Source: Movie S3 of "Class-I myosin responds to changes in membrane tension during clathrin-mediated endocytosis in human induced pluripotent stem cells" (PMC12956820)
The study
The authors film genome-edited human stem cells (hiPSCs) carrying fluorescent tags on their own endocytic proteins, and test what the class-I myosin Myo1E, a motor that can bind both actin filaments and the plasma membrane, does in endocytosis at different membrane tensions.

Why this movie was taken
It shows cells with both copies of the Myo1E gene knocked out (Myo1E-/-), under normal conditions; a companion movie shows cells with Myo1E. Four panels, left to right: AP2-RFP (endocytic coat marker; a spot appearing marks the start of an event), Dnm2-GFP (dynamin2, the scission factor; its peak marks vesicle scission), ArpC3-JF635 (a subunit of the Arp2/3 complex, which nucleates branched actin), and the merge (magenta, green and cyan respectively). Single channels are in grey. TIRF microscopy, so only the cell surface next to the glass is seen. One frame per second for 5 min, played at 10 frames per second; clock in the merge panel. Scale bar 5 µm.

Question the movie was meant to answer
How do the coat, scission and branched-actin markers behave over time at the membrane of cells without Myo1E?

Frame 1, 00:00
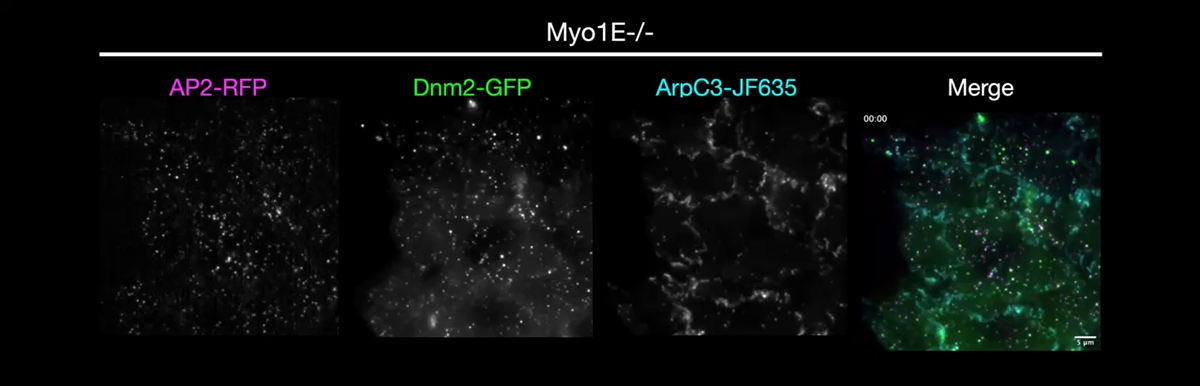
These stem cells are taking up membrane by clathrin-mediated endocytosis across the surface pressed to the glass, and even without Myo1E they have assembled many coated sites. Normally AP2 binds the inner membrane face, gathers cargo and clathrin, and the coat bends the membrane into a pit. Dynamin2 then collects at the narrowing neck and cuts the vesicle free, while Arp2/3 can build a branched actin network whose growth helps pull the pit inward, most usefully when membrane tension resists bending. Myo1E could tether or push that actin against the membrane, so the knockout asks whether coats stall, or dynamin and actin arrive late or linger, without it.

Here AP2 forms scattered diffraction-limited spots, and many coincide with Dnm2, so numerous sites already hold dynamin. AP2-rich spots with little Dnm2 are probably younger; bright Dnm2 spots with little AP2 could be late sites that are losing their coat or dynamin elsewhere. The Dnm2 haze is probably its cytosolic pool. ArpC3 concentrates mostly in ragged ribbons that seem to follow cell margins and contacts, probably protrusive lamellipodial actin, with few distinct spots at coats. One frame cannot show lifetimes or whether scission succeeds.

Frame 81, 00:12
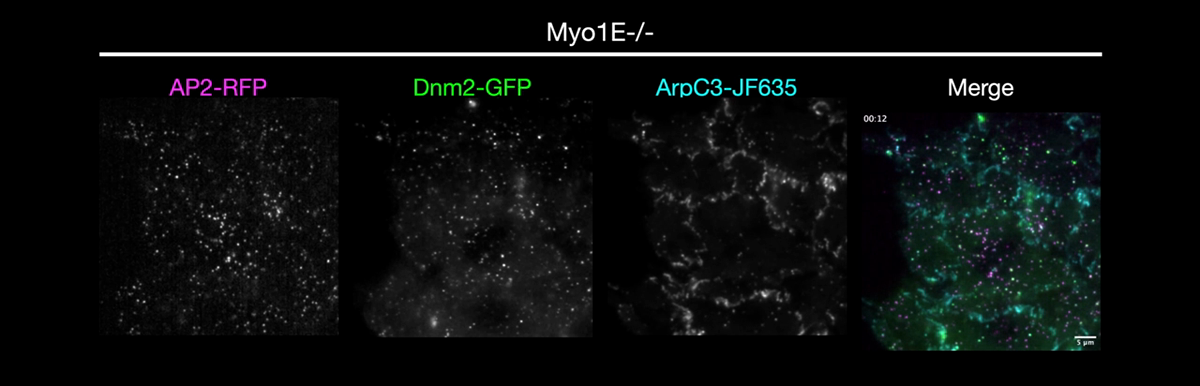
Twelve seconds is short compared with a typical clathrin event, usually tens of seconds to a minute or more, and most coats here are still mid-event: the AP2 pattern is largely unchanged, and many Dnm2 spots hold their places. Two neighbouring bright Dnm2 sites stay bright throughout, which could mean slow scission or a long-lived plaque, but this is too brief to call them stalled. Partial turnover does occur: one bright Dnm2 spot beside a thin linear feature loses about half its signal by about 7 s and its AP2 weakens too, yet a weak spot remains. One of several close pits finishing, or an attempt being abandoned, would fit that better than a single clean scission.

The diffuse Dnm2 weakens while its spots remain, probably bleaching of the cytosolic pool, so AP2's greater prominence in the merge need not mean coat growth. ArpC3 ribbons change faster, intensifying along one contact, as expected if Arp2/3 keeps rebuilding marginal actin without Myo1E. Clear ArpC3 bursts at coats remain hard to pick out.

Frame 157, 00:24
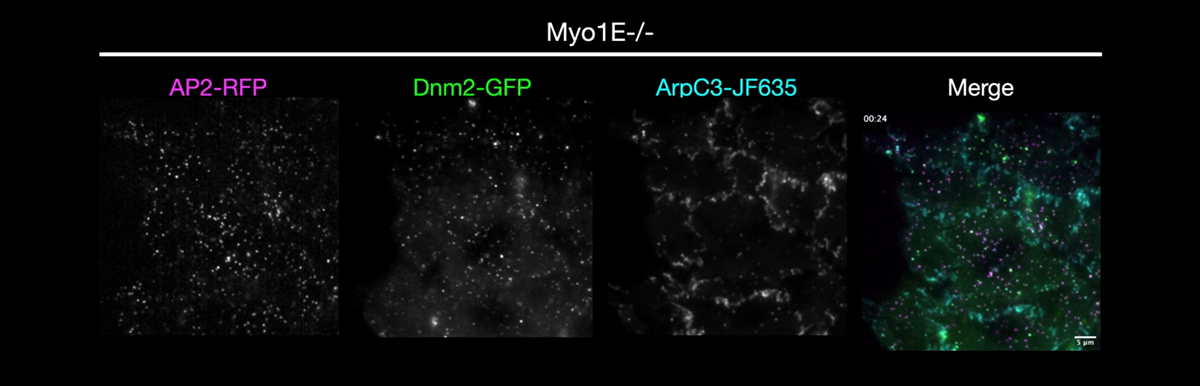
Individual sites are now reaching different fates, so clathrin-mediated endocytosis keeps turning over without Myo1E. Of the two neighbouring long-lived Dnm2 sites, one stays bright through 00:18, then fades over the next few seconds and is nearly gone by 00:24, while its partner holds its signal. The fading site loses its AP2 within the same few seconds, without a visible ArpC3 burst. Coat and dynamin leaving together is what a departing vesicle should do, so scission is the better reading, though an abortive site could look similar. Because the two sites lie only about 2 µm apart in the same cell, the difference probably lies in each pit's own stage or geometry. The persistent one has now held dynamin for the whole 24 s, which suggests slow scission or a plaque, but one site cannot be blamed on the missing motor.

Elsewhere another Dnm2 spot appears to brighten and stay, as expected if dynamin is still being recruited. ArpC3 ribbons keep their overall course along contacts with only local remodelling.

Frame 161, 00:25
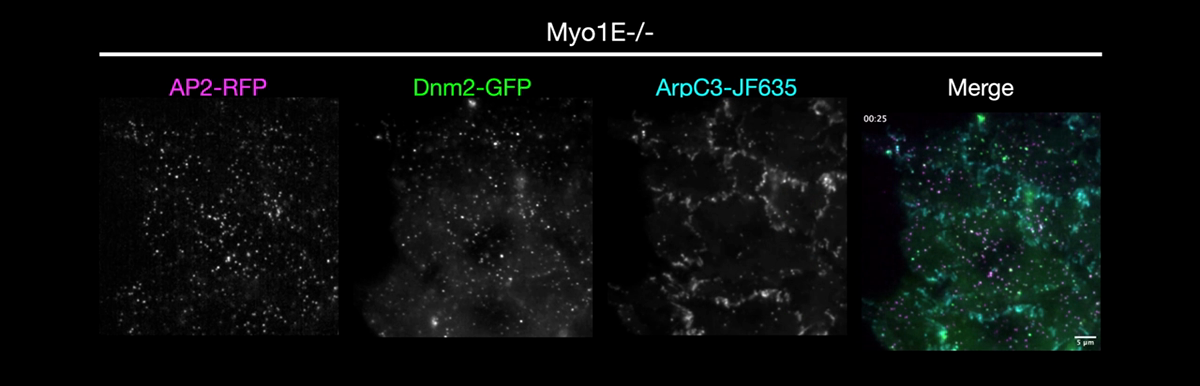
The endocytic machinery did not visibly advance in this one second. AP2 coats and Dnm2 spots hold their places, with brightness differences no larger than flicker. That fits sites anchored to the membrane and working over many seconds: in other mammalian cells, even the final dynamin rise and fall usually takes around ten seconds or more. So this interval says nothing about whether losing Myo1E slows them.

The coats still differ in composition. One irregular AP2-rich cluster carries little Dnm2, while a compact spot a few microns away is strong in Dnm2. The cluster could be several neighbouring pits or a flat plaque not yet forming necks. It lies at the edge of a patch where the Dnm2 haze is weak but AP2 spots persist, so membrane there is still close to the glass, and an organelle probably displaces the cytosol above it. ArpC3 ribbons keep their shape, with no clear burst at a coat.

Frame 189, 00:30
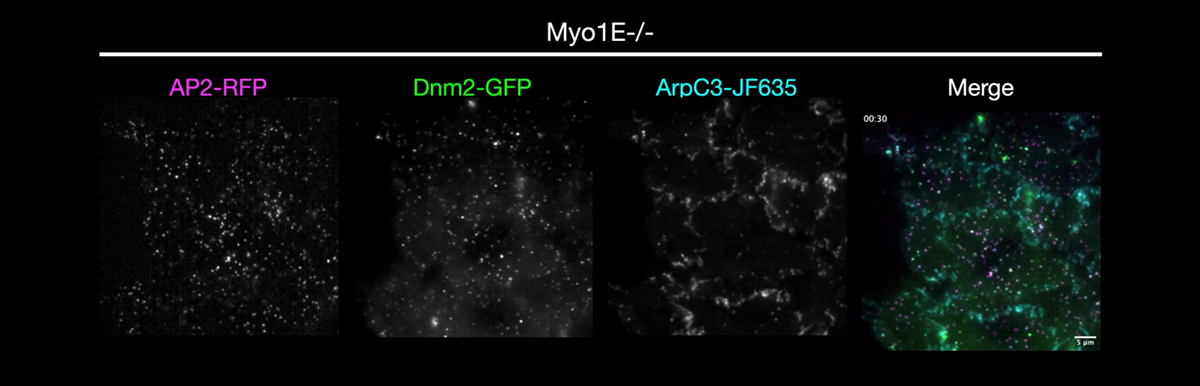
The coats stay in place and mostly keep their composition over these five seconds, so most sites are still partway through their events rather than completing them. The irregular AP2 cluster persists with little Dnm2, which fits a plaque or a group of pits without mature necks. The compact site nearby keeps its strong Dnm2. Five seconds is too short to call either site stalled by the loss of Myo1E.

Arp2/3 remains concentrated along the cell contacts, including a broad, fan-like ArpC3 patch that holds its position with only slight changes at its edge. This is probably a small lamellipodium pressed against the glass, its branched actin turning over while its outline stays similar. Several AP2 spots lie within or beside this patch. Overlap there cannot show that a coat recruited its own actin, because the marginal network would add ArpC3 signal anyway. Coats away from contacts are a better test, and most show no obvious ArpC3 rise here.

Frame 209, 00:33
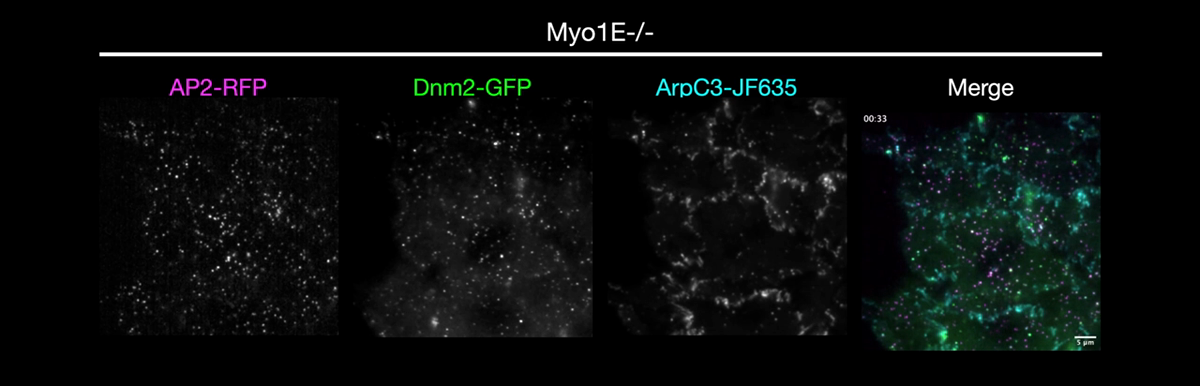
Three seconds bring no clear recruitment or loss at the coats: AP2 and Dnm2 spots keep their places, and the compact Dnm2-rich site stays bright throughout. The dynamin there is probably still exchanging with the cytosol, so a steady spot means balanced binding and release rather than inactivity. Whether the missing motor prolongs this phase cannot be judged from so short a stretch.

Not all Dnm2 looks like dynamin at a single pit neck. A diffuse Dnm2 patch persists beside the broad ArpC3 fan, with a tight group of Dnm2 spots next to it, and an irregular bright Dnm2 structure persists elsewhere, larger than one diffraction-limited pit. Dynamin2 is known to associate with cortical actin and ruffles in other cells, so the diffuse patch may be dynamin in that network, or simply more cytosol close to the glass; the larger structure could be clustered pits. Neither should be counted as a delayed scission event. The ArpC3 ribbons also keep their shape.

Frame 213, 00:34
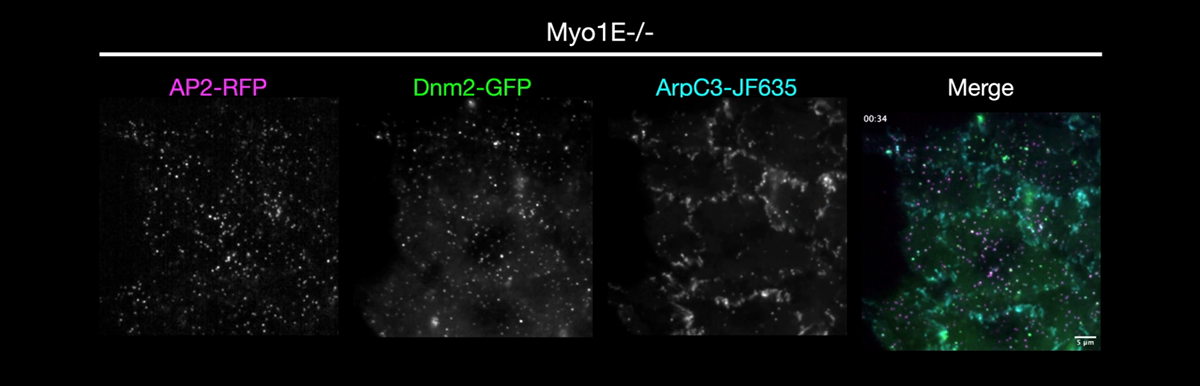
The endocytic sites did not visibly advance in this second. The AP2 coats and Dnm2 spots keep their positions and partners, including the AP2-rich cluster and the compact Dnm2-rich site near it, and brightness differences stay within flicker. The ArpC3 ribbons and the fan also keep their outlines, as expected when branched actin is replaced about as fast as it is lost.

One site just outside the fan is a candidate for a coat with its own actin: an elongated spot, present in both frames, where AP2, Dnm2 and apparently ArpC3 overlap. If that ArpC3 is real, Arp2/3 can reach a dynamin-bearing coat without Myo1E, leaving open whether its actin pulls effectively without the motor. The elongated shape could equally be two adjacent pits, and the fan's network is close enough to supply the ArpC3, so only a rise and fall in step with Dnm2 would settle it.

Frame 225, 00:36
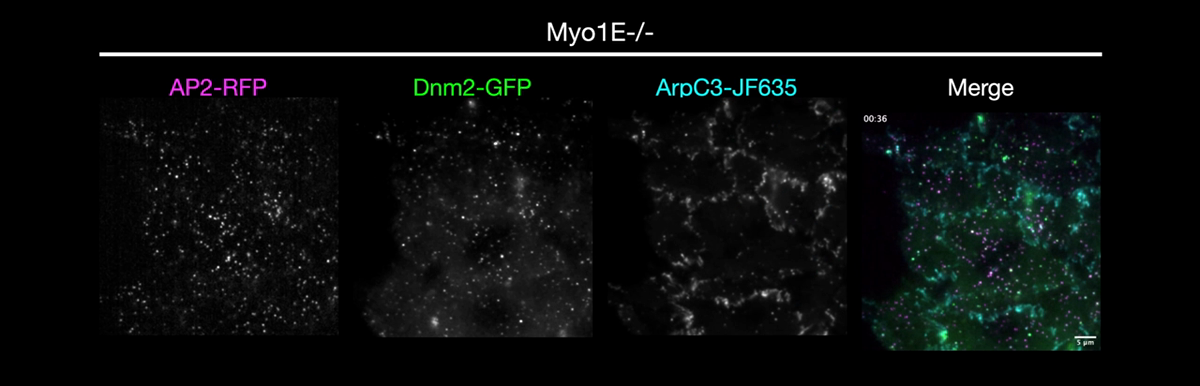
Endocytosis made no clear progress over these two seconds: the AP2 coats keep their positions, and the AP2-rich cluster and the compact Dnm2-rich site near it keep their contrasting compositions. Dynamin at that compact site neither peaks nor collapses, so there is no sign of scission there yet. Because a dynamin burst normally lasts several seconds or more, this short hold is compatible with ordinary timing as well as with a delay from losing Myo1E.

The elongated site beside the ArpC3 fan still combines AP2 and Dnm2 with apparent ArpC3. It looks slightly weaker at the end, but no more than flicker would explain, so it shows neither actin disassembly nor vesicle release. The fan and contact ribbons keep their courses with only small local changes in brightness, probably because Arp2/3 is still renewing the marginal network. Myo1E is evidently not needed to hold that network together on this timescale.

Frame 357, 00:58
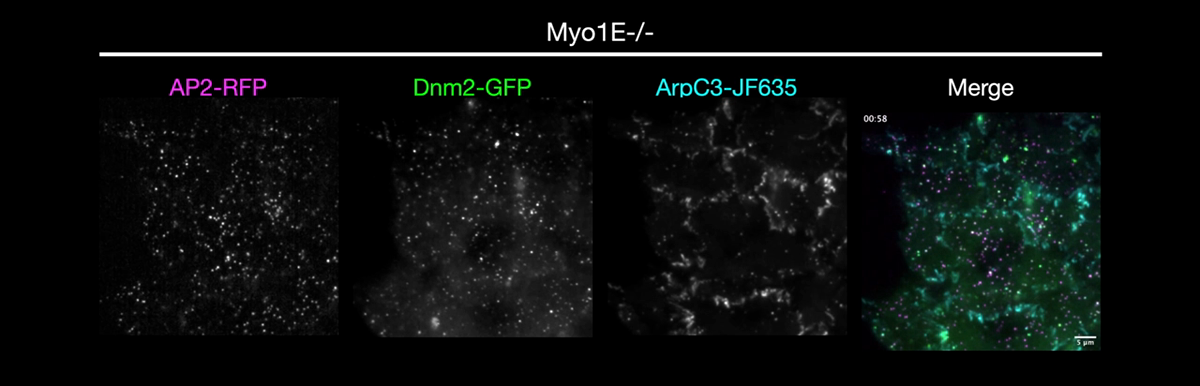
Interior pits are starting and finishing out of step, so dynamin both arrives and leaves without Myo1E. The compact Dnm2-rich site keeps its dynamin until about 00:48, then loses more than half by 00:58, while its AP2 stays almost unchanged and no ArpC3 appears there. A single released vesicle should take its coat with it, so this may be one pit finishing within a plaque, or an abandoned attempt. The AP2-rich cluster nearby instead gains Dnm2.

Elsewhere, a spot with Dnm2 and some AP2 appears within a few seconds around 00:50 and holds to 00:58. An isolated interior site, which holds only weak AP2, gains Dnm2 steadily while a faint ArpC3 spot begins to build at the same place, a candidate for a pit assembling its own actin.

At the elongated site by the fan, Dnm2 strengthens from about 00:50 while its ArpC3 falls by nearly half, so the two are not rising and falling as one burst. The fan's inner edge sharpens into a ribbon, so marginal Arp2/3 also keeps remodelling.

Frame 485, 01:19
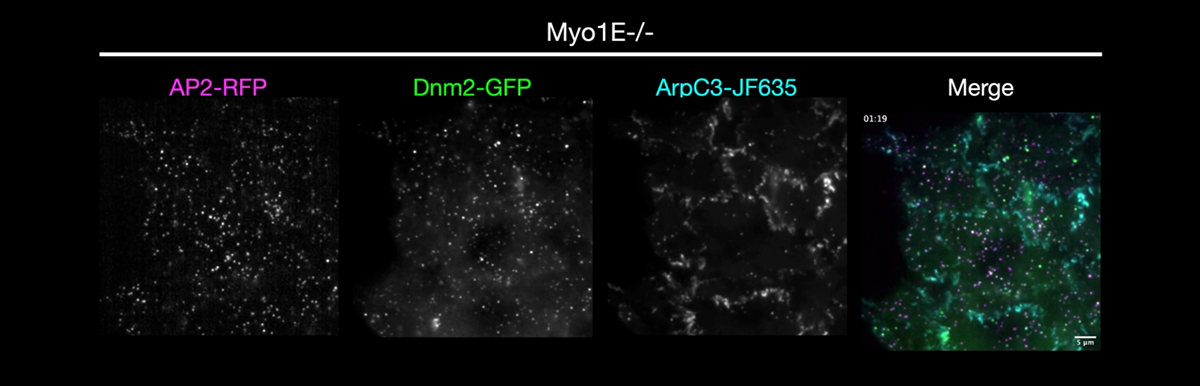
One short-lived endocytic site now runs its course: the spot that appeared around 00:50 keeps Dnm2 to about 01:03 and loses both Dnm2 and AP2 by 01:07, with no ArpC3 at it. A stay of under 20 s and joint loss of coat and dynamin fit prompt scission, so at least some pits may finish quickly without Myo1E and without detectable branched actin, although a coat drifting through the evanescent field could look alike.

The isolated interior site behaves differently. Its Dnm2 and ArpC3 keep climbing together while AP2 stays weak, so Arp2/3 is building on a pit well away from the contacts. The compact site has lost nearly all its Dnm2 but keeps its coat.

The large irregular Dnm2 structure at the tip of a contact ribbon resolves into two bright spots, one sharing its place with ArpC3 and AP2 and one rich mainly in Dnm2, so it was probably several close sites. The ArpC3 foci along the contact beyond the fan stay bright; an overall lift in the ArpC3 image at 01:19 exaggerates them.

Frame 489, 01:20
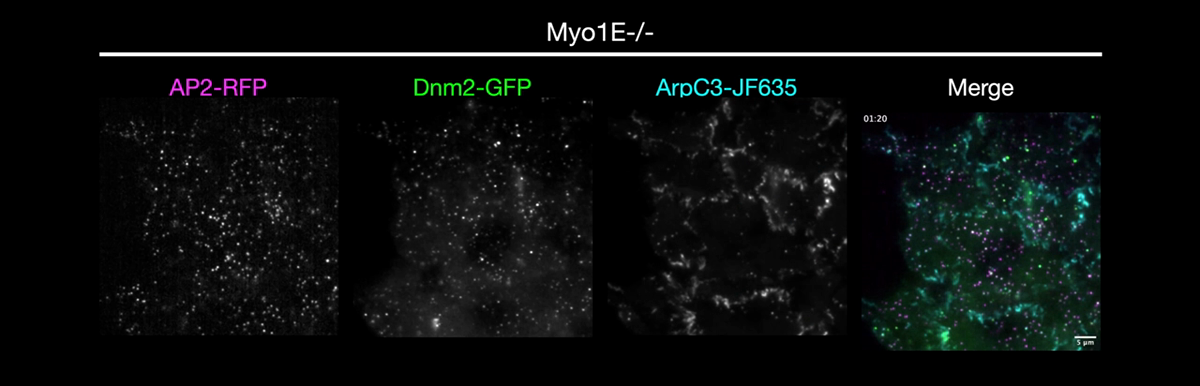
The endocytic sites did not visibly advance in this second. AP2 coats, Dnm2 spots and the ArpC3 foci beyond the fan keep their places and partners. The Dnm2 haze and the ArpC3 background both look weaker while their spots hold, but a drop this abrupt is an imaging effect rather than protein leaving the cytosol.

The sites still differ in how much branched actin sits with them. At the tip of one contact ribbon, a spot combining ArpC3 with AP2 and Dnm2 lies directly beside a Dnm2-rich spot with little of either. These could be neighbouring pits at different stages, or the ribbon may supply the ArpC3. Away from the contacts, the isolated Dnm2 spot has little AP2 but carries a distinct ArpC3 spot, which no contact could supply. By contrast, a coat bordering the weak-haze patch is bright in both AP2 and Dnm2 with no detectable ArpC3. Some pits thus recruit Arp2/3 and others do not, as in stem cells that have Myo1E, where ArpC3 marks only a subpopulation of sites (PMC9217951).

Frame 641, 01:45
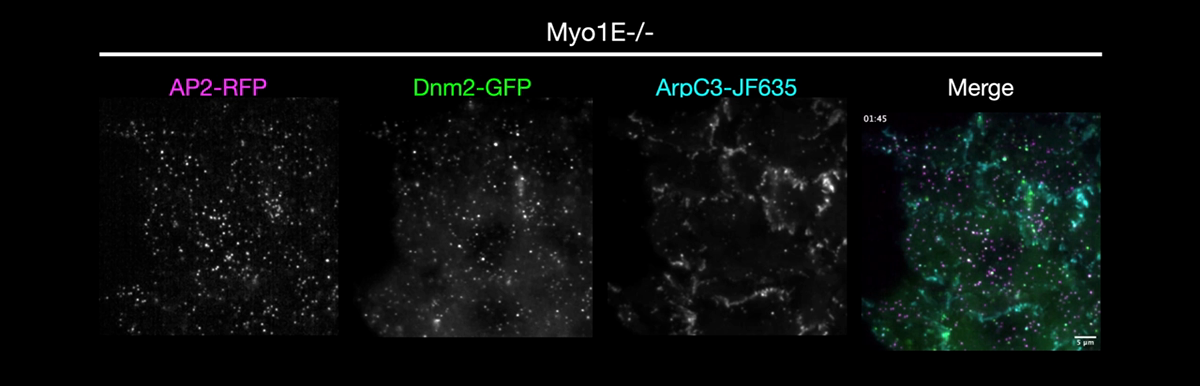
An interior pit reaches the late stage with its own branched actin. The isolated Dnm2 spot peaks around 01:32 to 01:36, loses its weak AP2 between about 01:28 and 01:40, then starts to dim, while ArpC3 on the same spot climbs to its highest level near 01:43. Actin building as dynamin peaks is the usual late-pit order, so that order can survive loss of Myo1E. ArpC3 has been gathering here for about 50 s before the Dnm2 peak, whereas in stem cells with Myo1E most ArpC3-positive sites reach that peak within 30 s (PMC9217951). This fits a slow pit, but it is one site.

At the contact-ribbon tip, the Dnm2-rich spot fades by about 01:32, while its AP2- and ArpC3-bearing neighbour gains Dnm2, supporting two separate structures. A larger irregular Dnm2 cluster near another contact dims gradually, as if several sites finish at different times.

At the margins, ArpC3 in one contact ribbon goes from broken clumps to a thinner, more continuous line, as branched actin is probably rebuilt along the edge.

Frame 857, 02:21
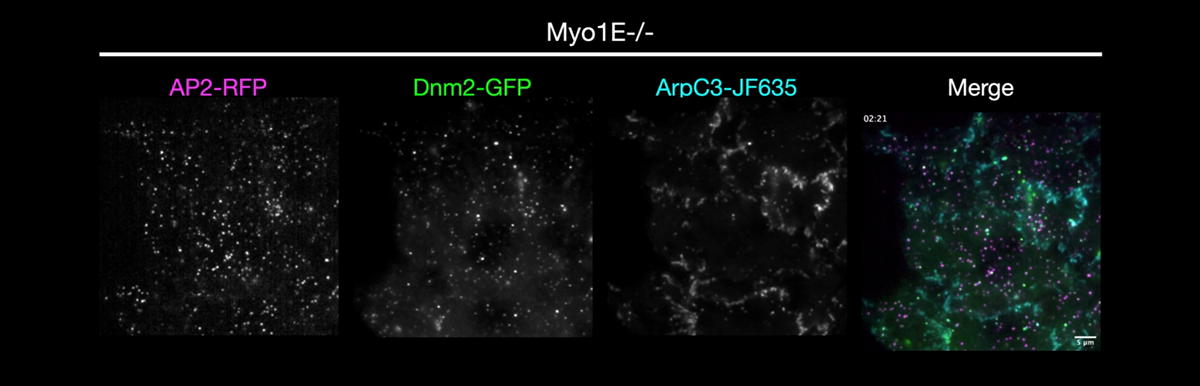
The isolated interior site now finishes in a clear order: Dnm2 collapses between about 01:46 and 01:52, its AP2 already gone, and ArpC3 lingers before fading out by about 02:06. Coat loss, a sharp dynamin fall and actin dispersing last fit scission followed by disassembly of the network, all without Myo1E.

Near the weak-haze patch, a site bright in AP2 and Dnm2 from the start loses that brightness in both by about 02:03, leaving neighbouring weak AP2 coats and no ArpC3. A single pit departing beside other coats is a plausible reading.

A few microns away, another interior site holds AP2, Dnm2 and ArpC3 together throughout, its ArpC3 strengthening until about 02:00 and then holding to 02:21. A fainter ArpC3 and Dnm2 spot forms right beside it. Both lie apart from the contact ribbons, so Arp2/3 is being kept at coats, not merely overlapping a margin. The first may be a slow pit or a plaque.

The AP2-rich cluster now carries much more Dnm2 than at the start. At the margins, ArpC3 thins in the lower contact ribbon as branched actin is probably lost there.

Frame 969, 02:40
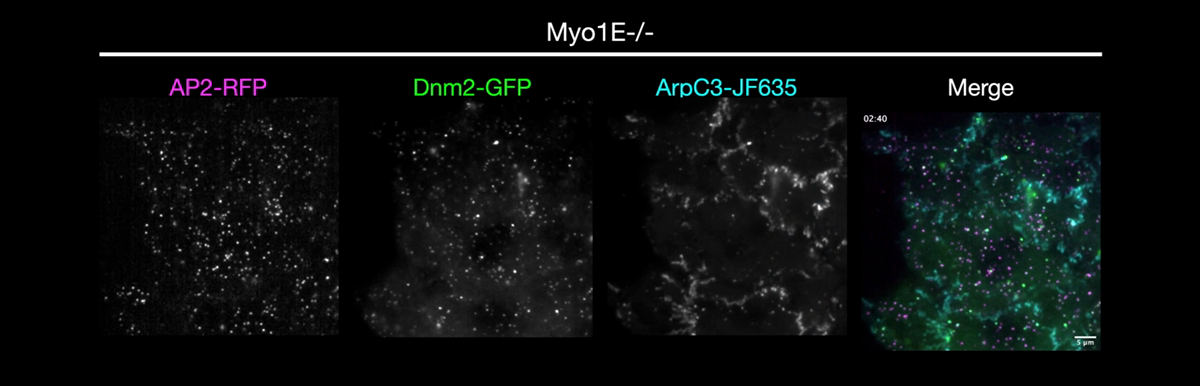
Two neighbouring ArpC3 sites in a cell interior now part ways. The fainter one loses its Dnm2 and ArpC3 together over roughly 02:30 to 02:40, as a finishing or abandoned pit would. The brighter one, carrying AP2, Dnm2 and ArpC3 together, keeps its ArpC3 at nearly the same level while its Dnm2 still rises. At 02:40 the whole ArpC3 image lifts for one frame, which hides small spots and should not be read as actin loss. Branched actin has now stayed at this coat for over half a minute since its peak with no dynamin fall, so a stalled pit or a plaque becomes more likely than a terminal burst.

Another interior site beyond the weak-haze patch also gains Dnm2 over a small, steady ArpC3 spot. The ribbon-tip site holds bright ArpC3 and Dnm2, as a plaque or an unproductive actin-rich site might.

Inside the fan's rim, the apparent strengthening of diffuse ArpC3 at 02:40 belongs to the same whole-image lift, so the marginal network itself changes only locally.

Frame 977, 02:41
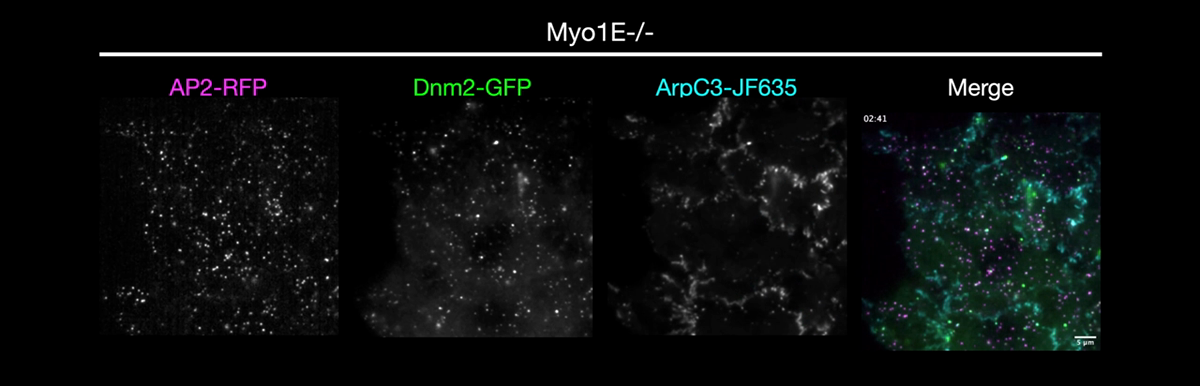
The endocytic sites did not visibly advance in this second: AP2 coats and Dnm2 spots keep their places, and the ribbon-tip site still holds bright ArpC3 and Dnm2. The diffuse ArpC3 inside the fan looks a little fainter, but the ArpC3 background dims with it across the cells, so this is more likely an imaging effect than branched actin disassembling.

One small, isolated ArpC3 spot in a cell interior holds steady, well clear of the contact ribbons, and coincides with a bright Dnm2 spot and probably some AP2. Marginal actin cannot easily explain it, so it is good evidence that Arp2/3 can gather with dynamin at a discrete site without Myo1E. What remains open is whether that actin does useful work. If ArpC3 and Dnm2 fall together within seconds, scission becomes plausible. If both linger, a stalled or plaque-like site becomes more likely.

